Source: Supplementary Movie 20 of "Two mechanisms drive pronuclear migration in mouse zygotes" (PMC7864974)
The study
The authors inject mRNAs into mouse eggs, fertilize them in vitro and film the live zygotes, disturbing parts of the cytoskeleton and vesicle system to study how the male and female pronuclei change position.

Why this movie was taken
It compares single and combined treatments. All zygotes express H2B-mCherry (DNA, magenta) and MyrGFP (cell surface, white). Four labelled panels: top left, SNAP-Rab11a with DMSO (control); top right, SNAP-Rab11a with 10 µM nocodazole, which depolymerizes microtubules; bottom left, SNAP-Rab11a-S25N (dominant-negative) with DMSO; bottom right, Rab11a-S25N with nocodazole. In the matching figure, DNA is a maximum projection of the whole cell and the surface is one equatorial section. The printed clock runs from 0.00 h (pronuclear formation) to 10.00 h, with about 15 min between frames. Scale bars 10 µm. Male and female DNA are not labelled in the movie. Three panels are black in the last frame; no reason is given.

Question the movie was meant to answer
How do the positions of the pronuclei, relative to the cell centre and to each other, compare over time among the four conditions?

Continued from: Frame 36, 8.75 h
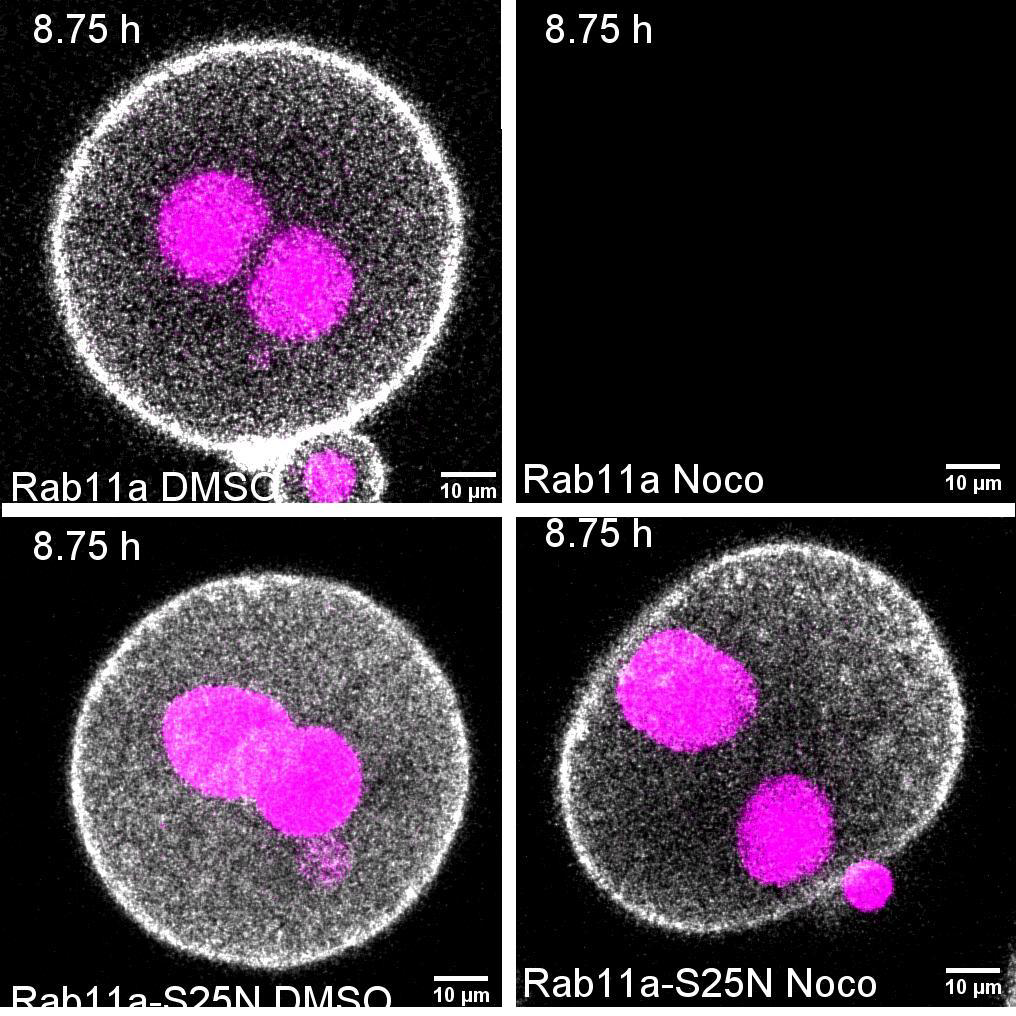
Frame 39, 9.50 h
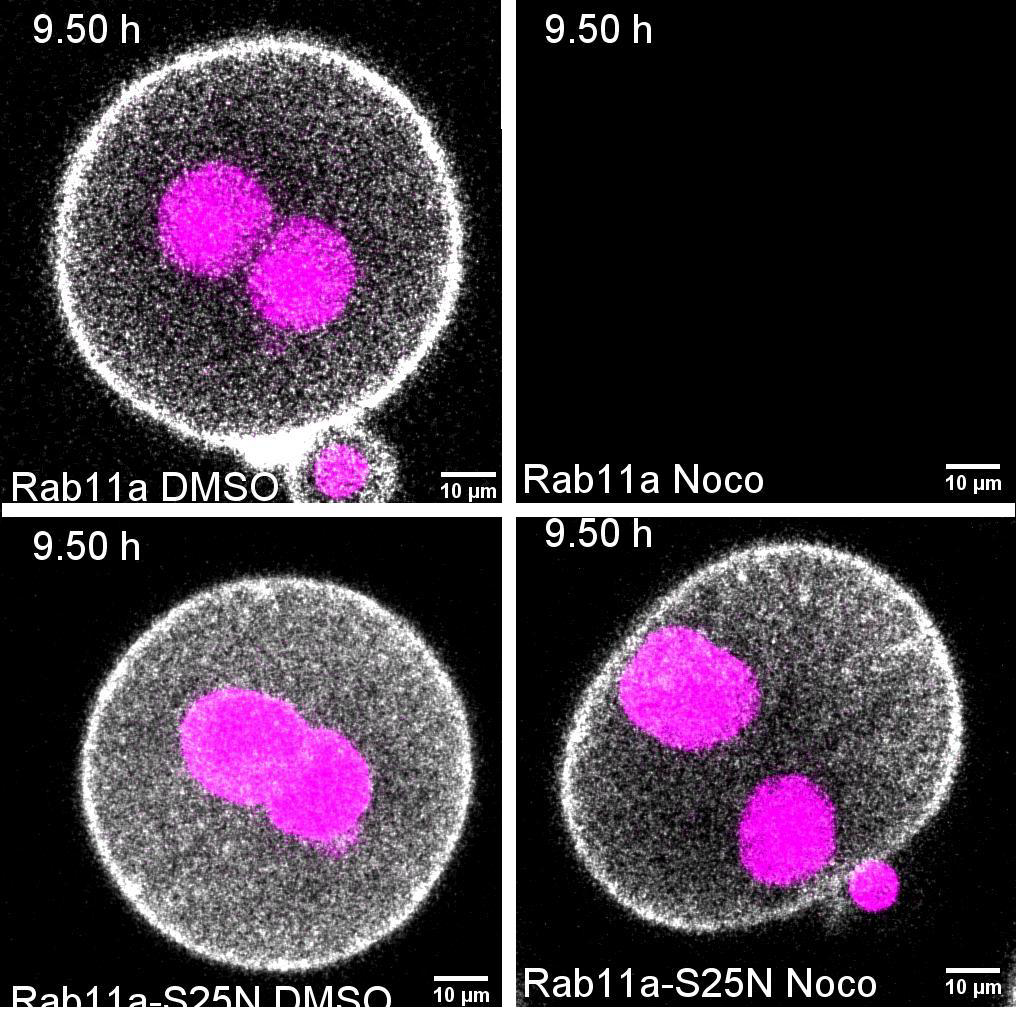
The zygotes hold their pronuclei where transport left them and remain in interphase, with H2B-mCherry still filling intact nuclei. The control pair stays close to the cell centre, about 19 µm apart.

With S25N alone, the pronuclei overlap a little more as their spacing eases from about 16 to 14-15 µm, while their midpoint remains within 2 µm of the centre. The faint presumed polar body DNA slides by about 5 µm until it partly overlaps the female, so slight cell rotation could bring the pair more nearly into line in projection. I would not read this as further attraction or fusion.

Under both treatments, the male stays beside the cortex and the pronuclei 31-32 µm apart, again without measurable progress. The early defect has therefore persisted through 9.5 h, whereas each single-treatment zygote had brought its pronuclei together, with S25N reaching the centre and nocodazole leaving the pair about 5 µm short of it. That fits microtubules and Rab11a-dependent transport partly compensating for each other, probably the latter through actin, although one zygote per condition cannot establish it.

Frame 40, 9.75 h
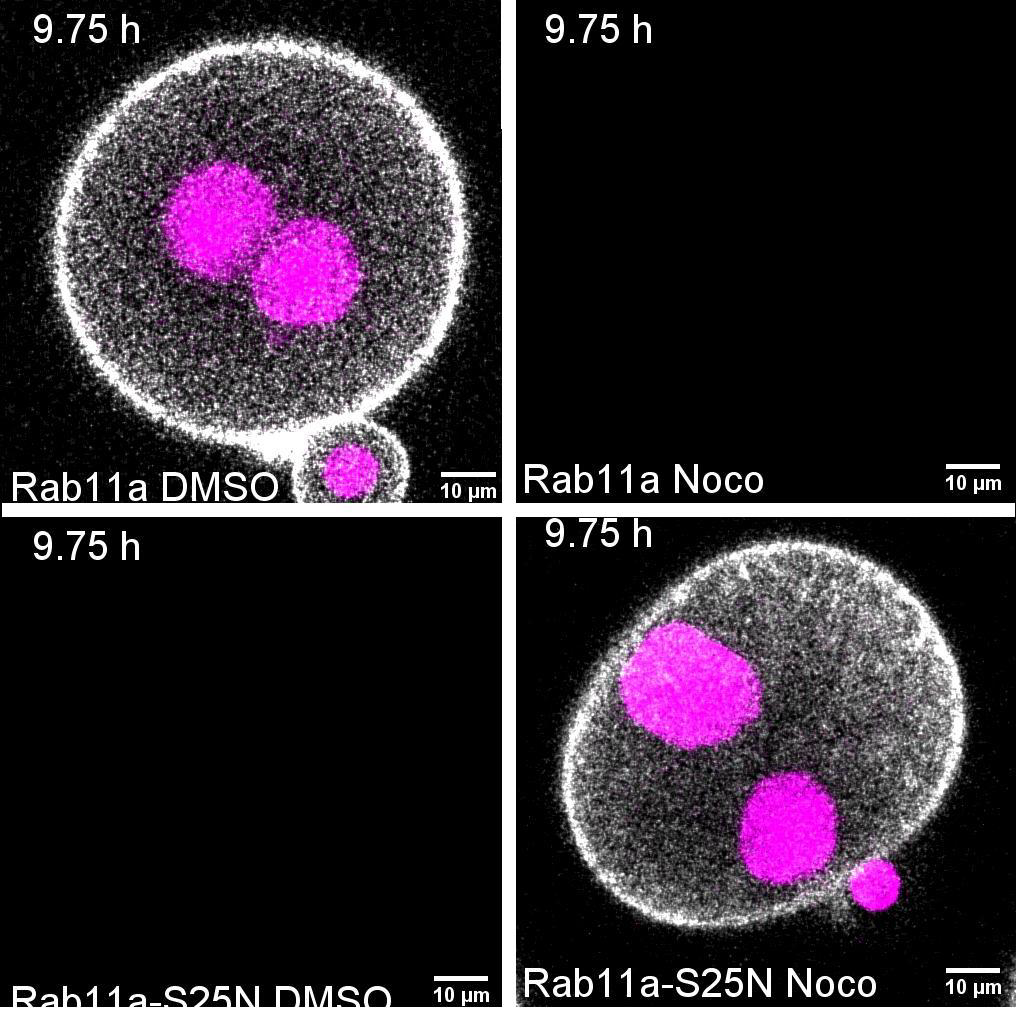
The two zygotes still on view keep their pronuclei where they were, with no sign of mitotic entry: H2B-mCherry still fills intact nuclei, without condensed chromosomes. In the control, both pronuclei and the neighbouring polar body shift the same way by only 1-2 µm, which suggests slight rotation or drift of the whole zygote rather than transport, and the pair stays about 18-19 µm apart near the centre. Under both treatments, the male remains beside the cortex and about 31 µm from the female, so the combined loss of microtubules and Rab11a function still leaves them unpaired.

The S25N-only record ends after 9.50 h, when its intact pronuclei overlapped in projection about 2 µm off centre. That last view still supports slow but nearly complete centring without normal Rab11a function; the missing image cannot tell us whether this zygote then entered mitosis.

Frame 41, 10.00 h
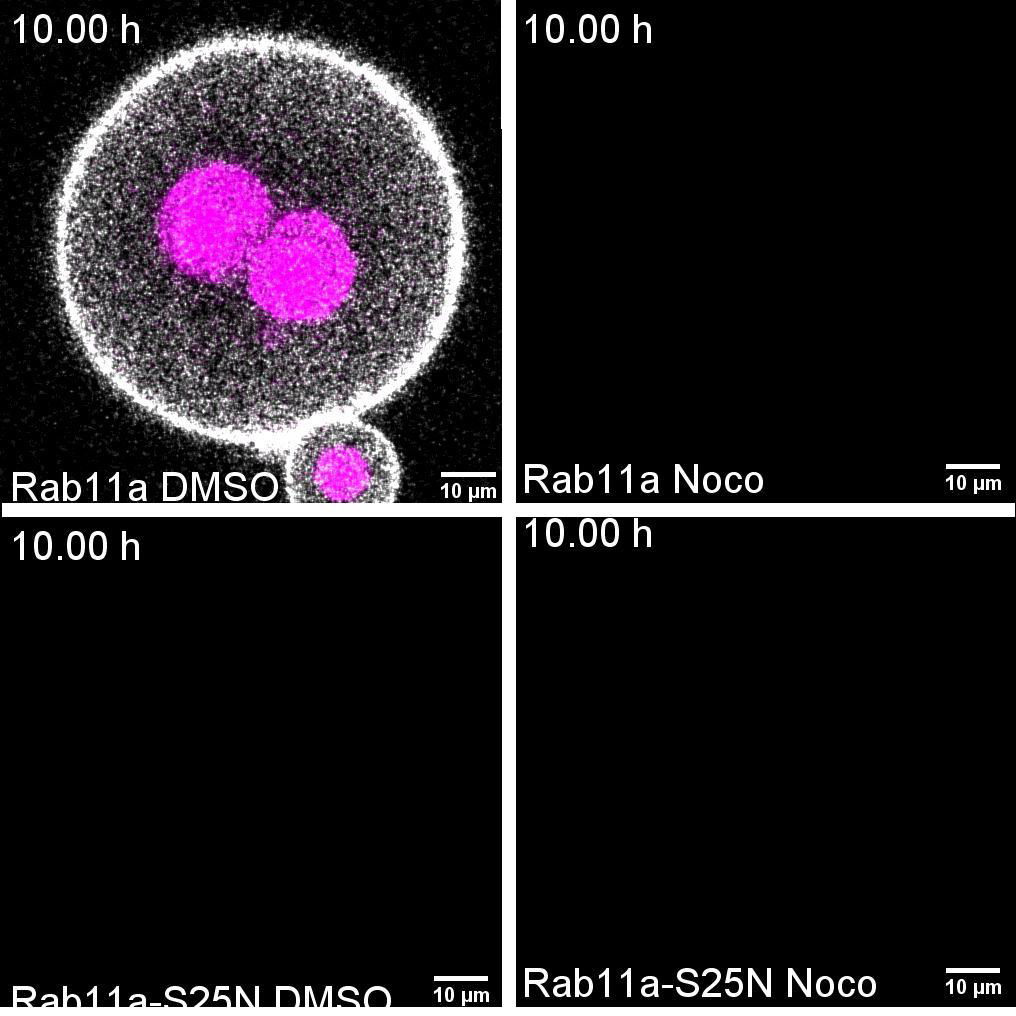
The control zygote continues to hold its pronuclei together at the cell centre in interphase. They remain about 18 µm apart, their midpoint within 1 µm of the centre, and H2B-mCherry fills smooth nuclei without condensed chromosomes. The polar body DNA and both pronuclei shift by only 1-2 µm, no more than slight rotation or drift.

The double-treated record ends after 9.75 h, when the large male still lay beside the cortex, 31-32 µm from the female; the missing image does not show its fate. By their last views, each single-treatment zygote had brought its pronuclei together: 14-15 µm apart with S25N, within 2 µm of the centre, and about 21 µm apart with nocodazole, but with the midpoint still about 5 µm off centre. Microtubules and Rab11a-dependent transport therefore probably back each other up in part, with the first favouring pairing and final centring and the second supporting early inward movement. Actin and vesicles were not imaged, Rab11a-S25N could disturb other trafficking, and each condition is one zygote.

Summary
Mouse zygotes carry parental chromatin from the periphery to the cell centre, probably by combining dynein transport along microtubules with Rab11a-dependent actin and vesicle activity. At 0.00 h every zygote had compact H2B-mCherry-labelled chromatin at the cortex, presumably paternal. By 1.25 h all four were building rounded pronuclei, and the control and nocodazole-only males had moved inward, mainly in the first half hour. The control pair then drew together, reaching about 21 µm spacing near the centre by 5.00 h and 18 µm by 10.00 h. With S25N alone, the male drew away from the cortex by only half as much early on, but the outlines touched by 3.75 h and the pair reached within about 2 µm of the centre by 7.50 h. With nocodazole alone, the pronuclei separated to about 32 µm by 3.75 h, then converged to 21 µm by 7.75 h, their midpoint still about 5 µm off centre. Under both treatments, they remained 31-32 µm apart through 9.75 h, the male beside the cortex, in an egg that flattened around it.

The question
The movie answers this partly. The ranking is clear: S25N delayed centring but the pair nearly reached the centre; nocodazole altered the route and left a converged pair short of it; the double-treated zygote neither paired nor centred its pronuclei. The 3.75 h frame best separates the conditions: S25N pronuclei are close but off-centre, nocodazole-only pronuclei far apart. The 6.25 and 9.50 h frames show the combined defect persisting, with most of the male's small inward shift due to its growth and to flattening of the egg. This supports partly redundant systems, microtubules favouring pairing and final centring, and Rab11a supporting early inward movement. Each condition is one zygote, projection hides depth, parental identities are inferred, and the nocodazole-only record ends after 7.75 h, so final positions cannot be compared directly.

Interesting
First, the male pronucleus is larger and less spherical in both S25N zygotes, about 25 by 21 µm at 9.50 h versus about 21 by 20 µm in the control. The S25N male in the study's Supplementary Movie 3 is likewise elongated, about 25 by 18 µm late on versus 23 by 21 µm with Rab11a. Rab11a inhibition might alter nuclear membrane supply or shape; a tilted nucleus could also explain it. Confidence is moderate for the elongated shape, lower for volume. Measure 3D volumes with an envelope marker across many zygotes.

Second, nocodazole-only pronuclei separate before converging. Actin-driven transport may strengthen later, or cell rotation may dominate early. The nocodazole zygote in Supplementary Movie 15 also goes from about 33 to 35 µm after 3.25 h, then closes to 25 µm by 10.5 h, while its control reaches 17 µm. I am fairly sure of the separation in projection, not its cause. Track pronuclei in 3D against surface landmarks while imaging actin and Rab11a vesicles.

Third, the double-treated zygote becomes asymmetric, going from about 77 by 75 µm at 1.25 h to 80 by 65 µm at 9.50 h, with flattened flanks beside the male and the polar body. The nocodazole zygote in Supplementary Movie 15 is also indented near its polar body, and the nocodazole-only egg here flattens slightly, so microtubule loss may contribute without Rab11a inhibition. In other work, blocking Myosin-Vb left pronuclei at the cortex and strongly deformed the zygote (PMC4725770). Altered cortical tension and contact with the polar body both remain possible. The shape is clear, its cause is not. Compare replicates and measure tension by micropipette aspiration.

